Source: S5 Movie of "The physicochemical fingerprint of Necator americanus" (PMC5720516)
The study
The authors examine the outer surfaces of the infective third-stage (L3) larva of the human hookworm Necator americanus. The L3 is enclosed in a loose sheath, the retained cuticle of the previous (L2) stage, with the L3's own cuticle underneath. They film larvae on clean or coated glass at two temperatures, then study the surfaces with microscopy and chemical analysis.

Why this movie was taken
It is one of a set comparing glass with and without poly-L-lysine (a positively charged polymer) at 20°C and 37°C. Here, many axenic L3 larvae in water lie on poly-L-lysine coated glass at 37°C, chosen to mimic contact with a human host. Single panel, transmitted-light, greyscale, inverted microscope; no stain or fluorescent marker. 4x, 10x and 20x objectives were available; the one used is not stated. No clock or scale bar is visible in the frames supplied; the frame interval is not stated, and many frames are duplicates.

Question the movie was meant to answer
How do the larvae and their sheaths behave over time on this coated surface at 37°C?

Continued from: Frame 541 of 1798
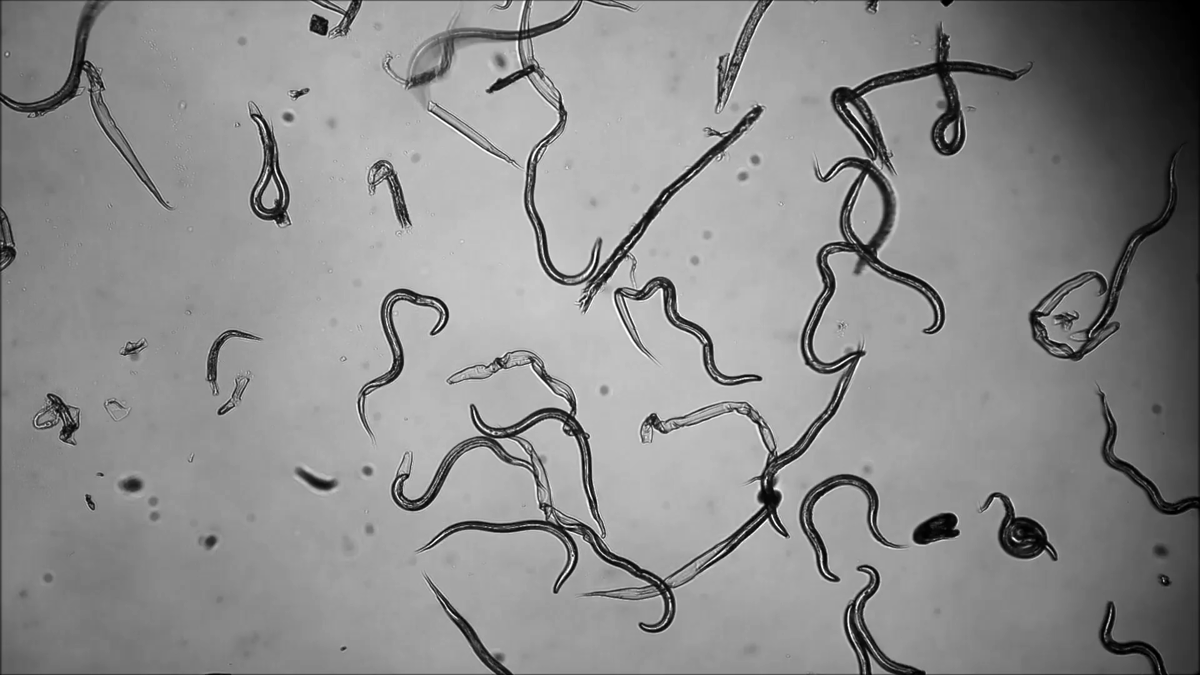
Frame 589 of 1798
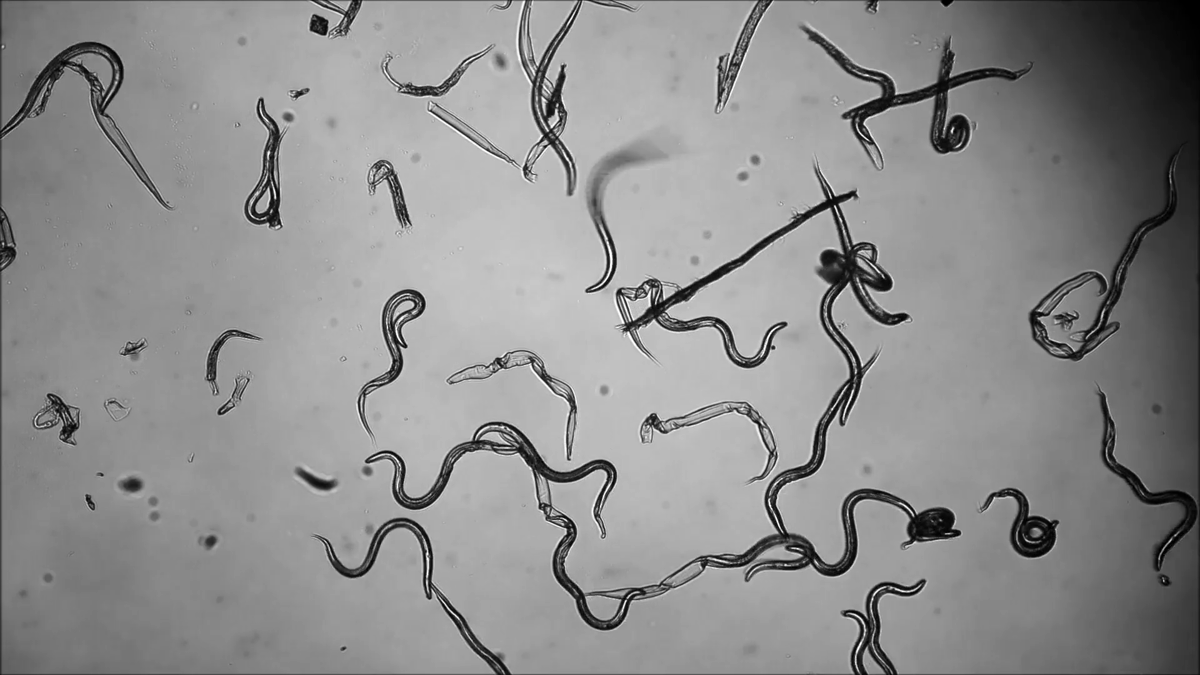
The larvae's pulling completes the best-documented exsheathment so far. At the upper centre, the larva tethered to the long kinked sheath reaches out nearly to full stretch. Its trailing end then comes free of the mouth, leaving the clear tube in place. The freed larva at once sweeps its body fast enough to blur, partly lifting off the glass, so its muscle drive remains strong. Release looks abrupt after prolonged struggling, probably because the held sheath resists following until the tail slips out.

Above the central tube, the clear kinked length behind the bent tip grows again, so that larva has probably resumed sliding forward. The central tube stays empty and in place. The sheathed larva that lay across its closed end moves clear, its own pointed sheath tip still on it.

The frayed rod is swung round twice without bending, supporting my view that it is inert. The left-edge sheath still holds its larva, and a new tangle tightens right of centre.

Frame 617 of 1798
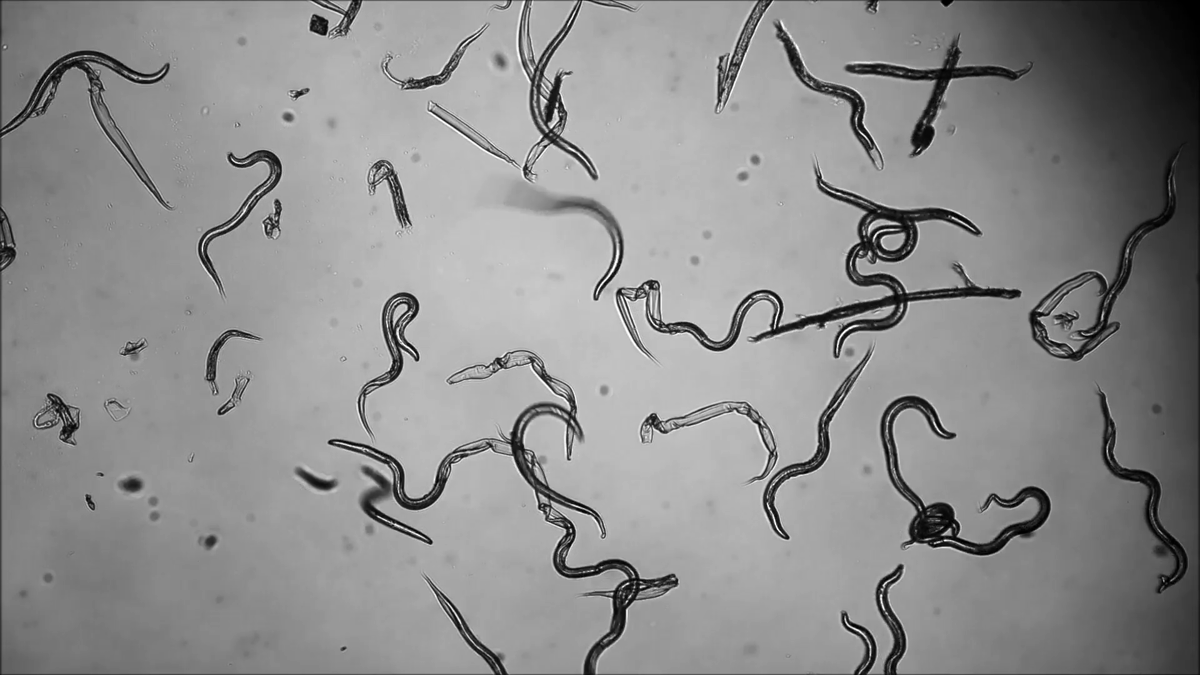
The larvae keep up full muscular effort, and the main result this time is tangles loosening while most anchors hold. Right of centre, the dark knot opens into separate loops and the chain of bodies below it breaks up, yet the lowest larva's pointed sheath tip stays put. At lower right, the tight coil unwinds and reaches the neighbouring knot, its hooked end still fixed.

At lower centre, a larva that had advanced in its clear sheath turns back on itself. The pointed tip holds, so the sheath creases and is drawn into a short double fold, with the larva's trailing part still inside.

The larva freed last interval is less free than I implied. Its blurred tail sweeps widely, but its other end, probably the head, repeatedly returns to one spot beside the bent sheath tip. Its own cuticle may stick locally, or it may be snagging. In the owner of that bent sheath, the clear length beyond the kink now becomes easier to see, consistent with further slow sliding.

The frayed rod swings away unbent again, and the left-edge sheath still holds.

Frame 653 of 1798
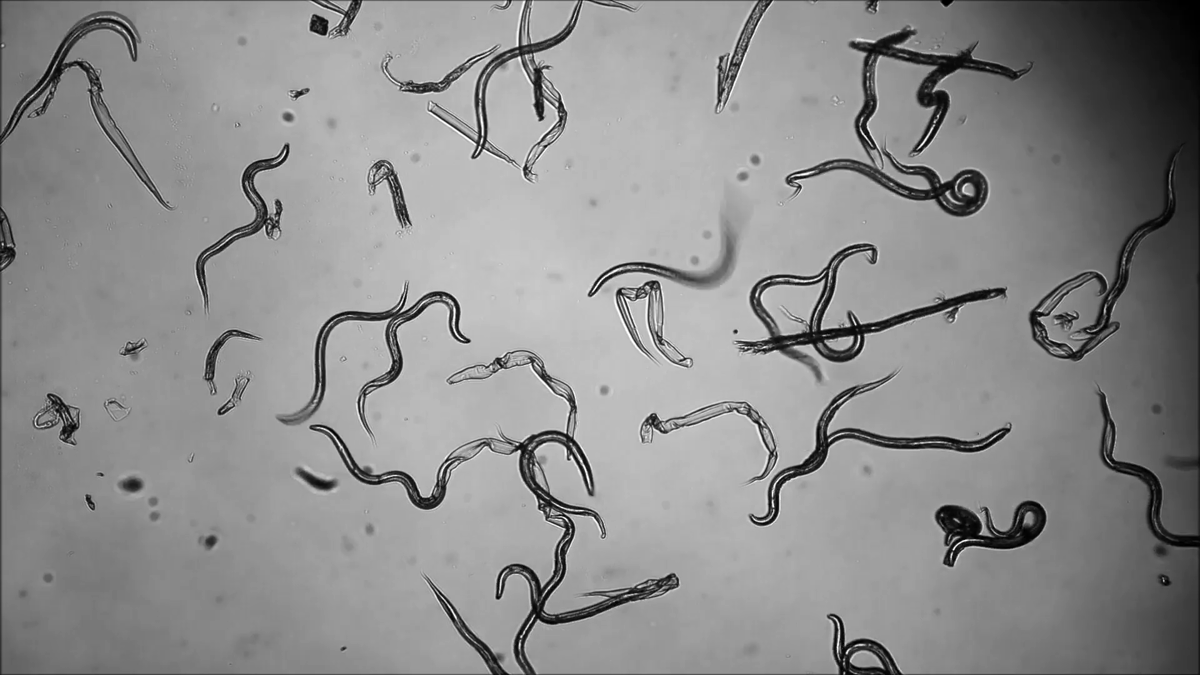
The larvae's pulling completes another exsheathment, this time in the animal above the central tube whose progress had earlier stalled. Its sheath stays hinged at the bent tip while the body throws loops and then reaches outward. The clear length grows steadily until only a thin tail remains at the mouth. The tail then slips out, rests beside the mouth for a short while, and the larva dashes off to entangle with a hooked neighbour, leaving the kinked tube open and empty. Slow sliding followed by sudden release fits the earlier upper-centre case, probably because grip falls as less body remains inside.

That earlier freed larva still swings widely, with its sharper end again beside the same sheath tip, so local sticking remains plausible.

At lower centre, the larva still lies in its doubled sheath, its trailing part running into the fold while the rest reaches out, so it has not yet escaped.

Elsewhere, one larva leaves the lower-right knot and reaches the larva with the fixed pointed tip, while a compact coil stays behind. The left-edge sheath still holds.

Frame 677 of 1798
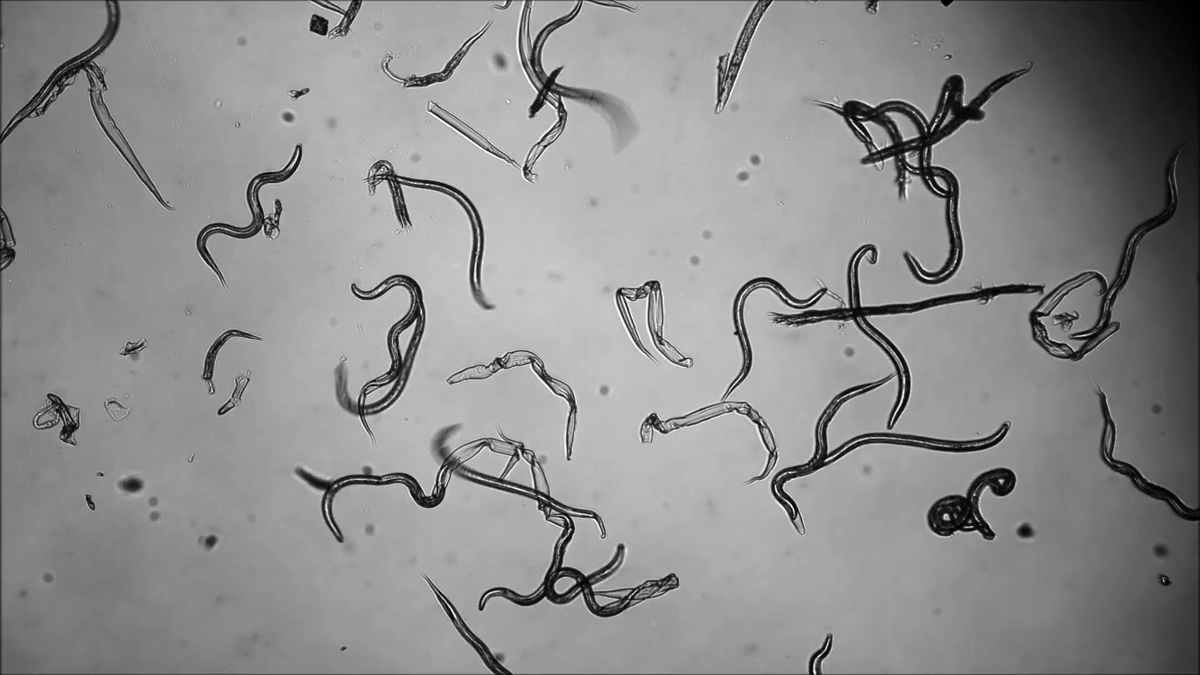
The larvae that have shed their sheaths now travel, whereas those still sheathed mostly pivot, which points to the held sheath as the main restraint. The animal freed at the upper centre leaves the spot beside the bent sheath early in the interval. What appears to be the same larva then swims leftward and snags a folded cast sheath, so any local sticking I proposed was temporary.

The larva that slipped from the kinked sheath also breaks away from its hooked neighbour. It darts up to the hooked end of an upper-right larva, then returns and stays with its narrow end beside its old tube while the rest explores. That may be snagging, brief adhesion or a pause.

The upper-right larva loses its own hooked hold after that contact and is drawn into a tighter knot; the collision may have helped. The central hooked end and left-edge sheath still hold. At lower right, the compact coil becomes two dark bars and then coils again, supporting rolling rather than uncoiling. I see no new exsheathment.

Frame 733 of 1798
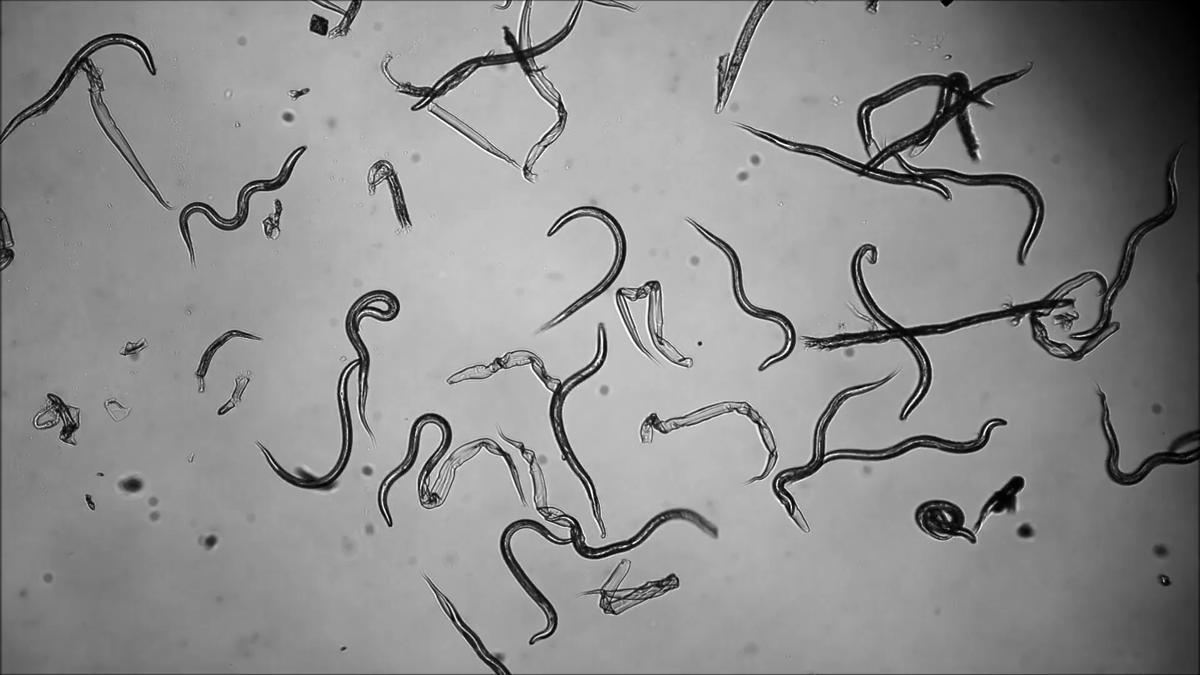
The larvae complete another exsheathment, at lower centre. The animal in the doubled sheath loops away from it, its thin tail draws out of the mouth near the middle of the interval, and a short, open limb is left standing beside the fold. The freed body and its neighbours cross the empty tube again, then move off. The fold had turned the larva back on itself without stopping it, since the pointed sheath tip held throughout.

The larvae released earlier stay mobile, which supports the held sheath as the main restraint. The one snagged on the folded cast sheath slips away at once and sweeps through open water with blurring strokes. The other stretches, swings and leaves its old tube late in the interval, so its attachment there was temporary.

Left of the central tube, by contrast, a larva swings from nearly flat to upright about a narrow, clear-tipped end that never shifts, so a tiny contact can hold against full muscular effort. The arched sheath below centre also keeps its owner at its mouth, and the left-edge larva stays caught on its cast sheath. The upper-right knot partly loosens as one pointed-ended larva extends outward.

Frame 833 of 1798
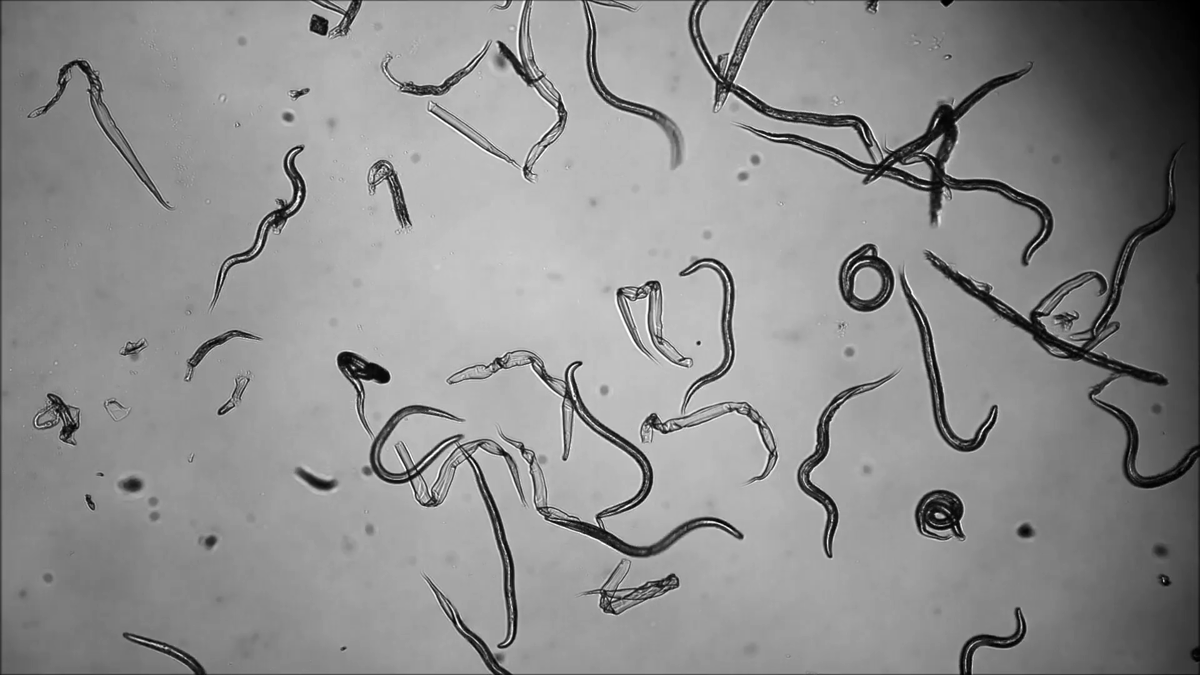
The larvae's pulling empties the arched sheath below centre early in the interval. Its owner loops at the mouth, the tail slips out, and a clear, open-ended limb is left standing beside the arch, which does not move. Another larva lying across the sheath at the end is a passer-by.

At the left edge, the longest struggle I have followed ends in escape from a snag. The larva arches clear of the crumpled arm and sweeps across the tapered tube freely, then leaves. The tube and its arm, which ends in its own clear tip, stay on the glass. The arm had lain along the outside of the body, which explains the grip partway along it and shows that a cast sheath can hold a larva that is not its owner.

Elsewhere, tiny anchors still resist full effort: left of centre, a larva folds into a dark bundle above its unmoved clear tip, and the hooked larva right of centre swings and then coils about its fixed end.

Tangles loosen too. One larva leaves the coil at lower right, and the upper-right loop opens outward. The frayed rod again pivots unbent.

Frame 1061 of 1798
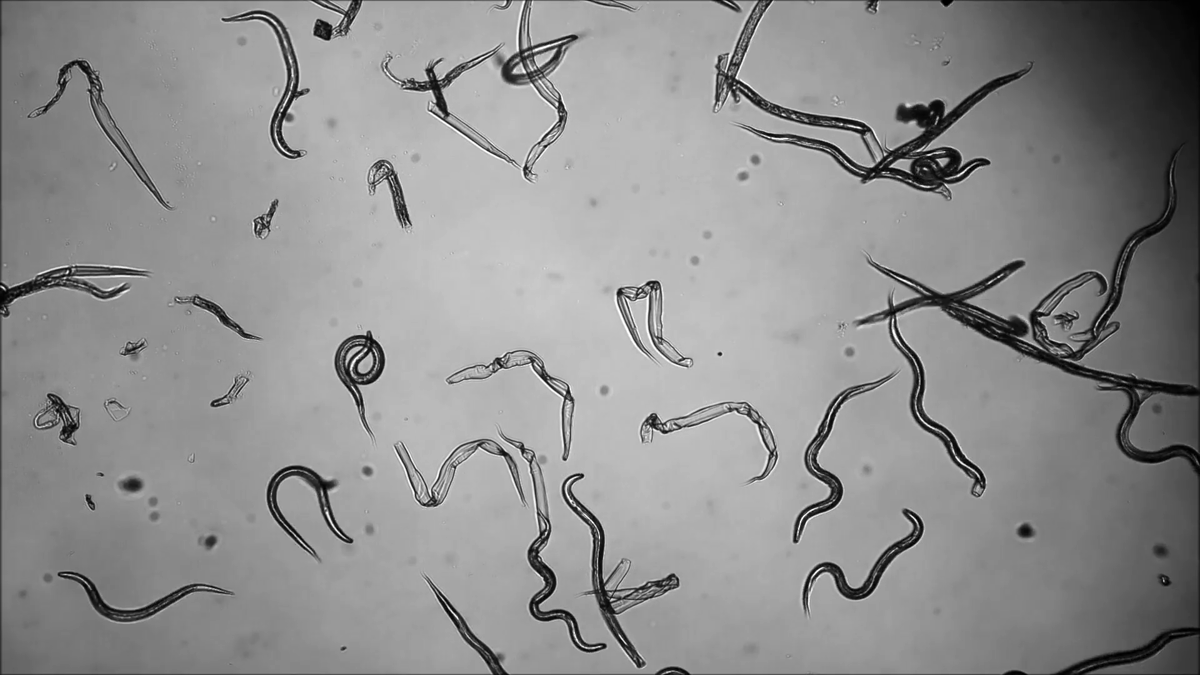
The larvae leave no new shell that I can follow in this interval, and the arched sheath stays empty and open-ended in place. At upper left, a passing larva sweeps against the tapered sheath without shifting it, so that tube grips the glass with no living body in it.

Restraint still varies between animals. The larva beside the central tube has no obvious sheath, yet it pivots for most of the interval about the tip of its narrow tail, which stays at one spot, before it pulls loose and leaves. A bare L3 may therefore also be held for a while, at a point. Its neighbour at right swings about an unmoved clear tip, as does the larva left of centre, which opens from a dark bundle, stretches out and coils again. The upper-right coiled larva repeatedly reaches out and rewinds about its hooked end. The lower-right coil, by contrast, unwinds fully and travels with clear ends still on it, so sheathed larvae are not always held.

A tangle bearing clear, open sheath ends enters at the left edge and keeps shifting, probably moved by larvae and not yet stuck. The frayed rod slides lengthwise, still unbent.

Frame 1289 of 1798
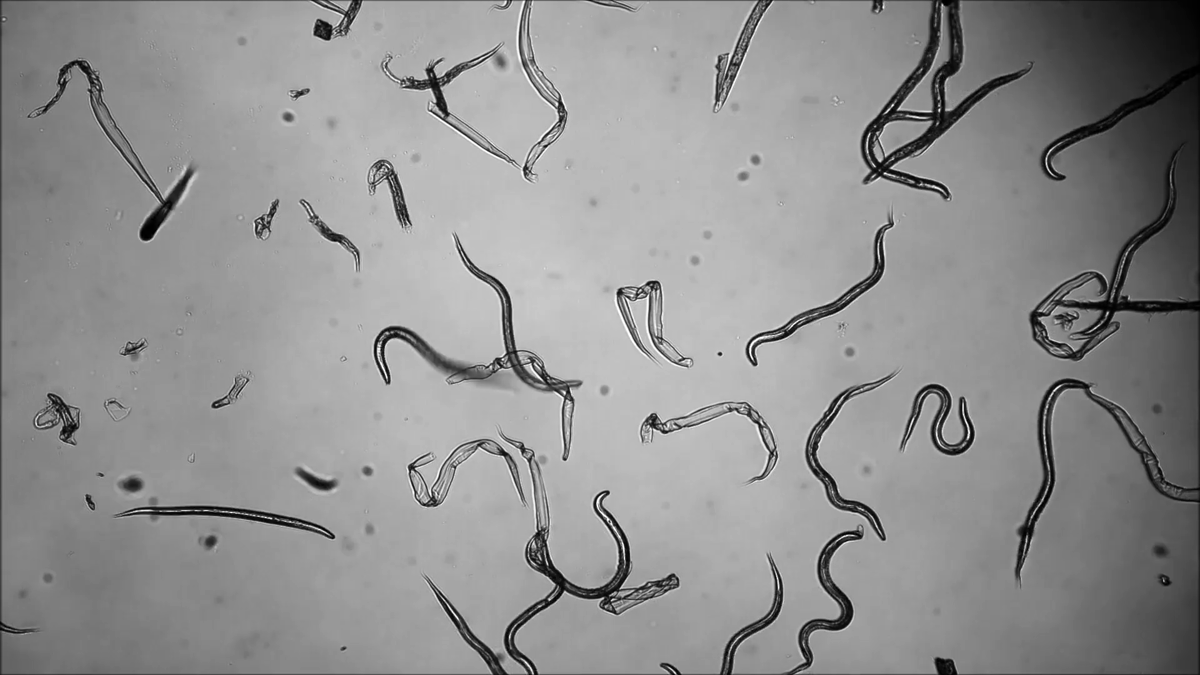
The larvae still exert full force, and anchorage is now failing as well as sheaths emptying. Left of centre, the larva long held by its tiny clear tip uncoils, loops and leaves, with no tube left behind, so struggle can break the grip on the glass without shedding the sheath. Several clear-tipped larvae travel right of centre, confirming that many sheathed animals are unattached.

At the right edge, a larva's hooked tip stays put while the clear, kinked length behind it grows until the visible tube is empty, so its body has slid out. The larva that later crosses the tube and meets that tip carries a clear cap of its own, so it is a passer-by.

Empty sheaths mostly hold as larvae sweep across them, though one limb of the arched tube folds over, so adhesion is patchy. A small fragment at left is dragged away and the left-edge tangle has gone; neither was firmly stuck. What is probably the frayed rod now rests across the right-hand hooked sheath.

The upper-right knot opens out, yet one clear hooked end there still holds, as does the clear tip right of centre.

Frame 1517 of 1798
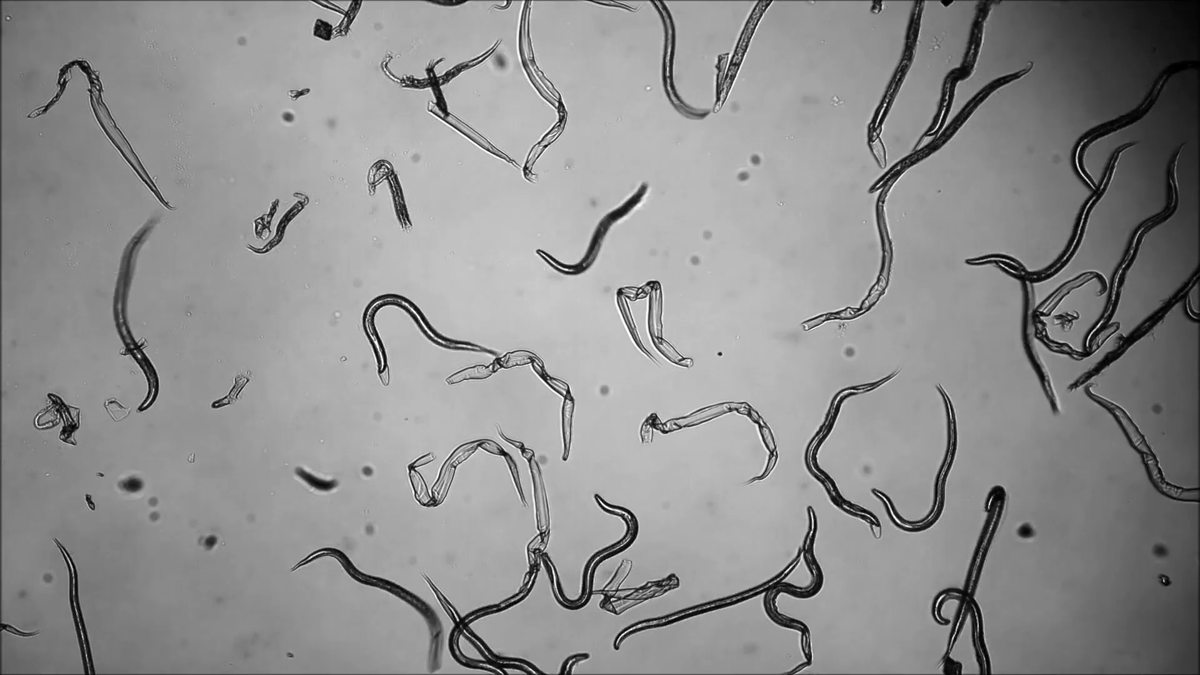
The larvae's pulling empties another sheath, just below the upper-right knot. A body there extends step by step toward the centre, leaving a twisted clear length behind it. Then its tail whips out of the mouth and it swims off to the right with no obvious sheath. Its long, open-ended tube stays in place, so slow sliding and abrupt release recur, although bodies crossing the knot obscure where that sheath is anchored.

At the right edge, the larva touching the hooked tip departs early and the kinked tube remains empty, supporting completed exsheathment there.

Sliding can also run backwards. Right of centre, the larva with the fixed clear tip hardly changes posture, yet a rounded clear cap appears at its opposite end, so the body has probably drawn back inside its sheath.

Adhesion remains uneven: a larva drags and folds a crumpled sheath piece at upper left, and the frayed rod shifts unbent, while most long tubes hold. At lower centre, a larva still pivots vigorously about its fixed narrow end.

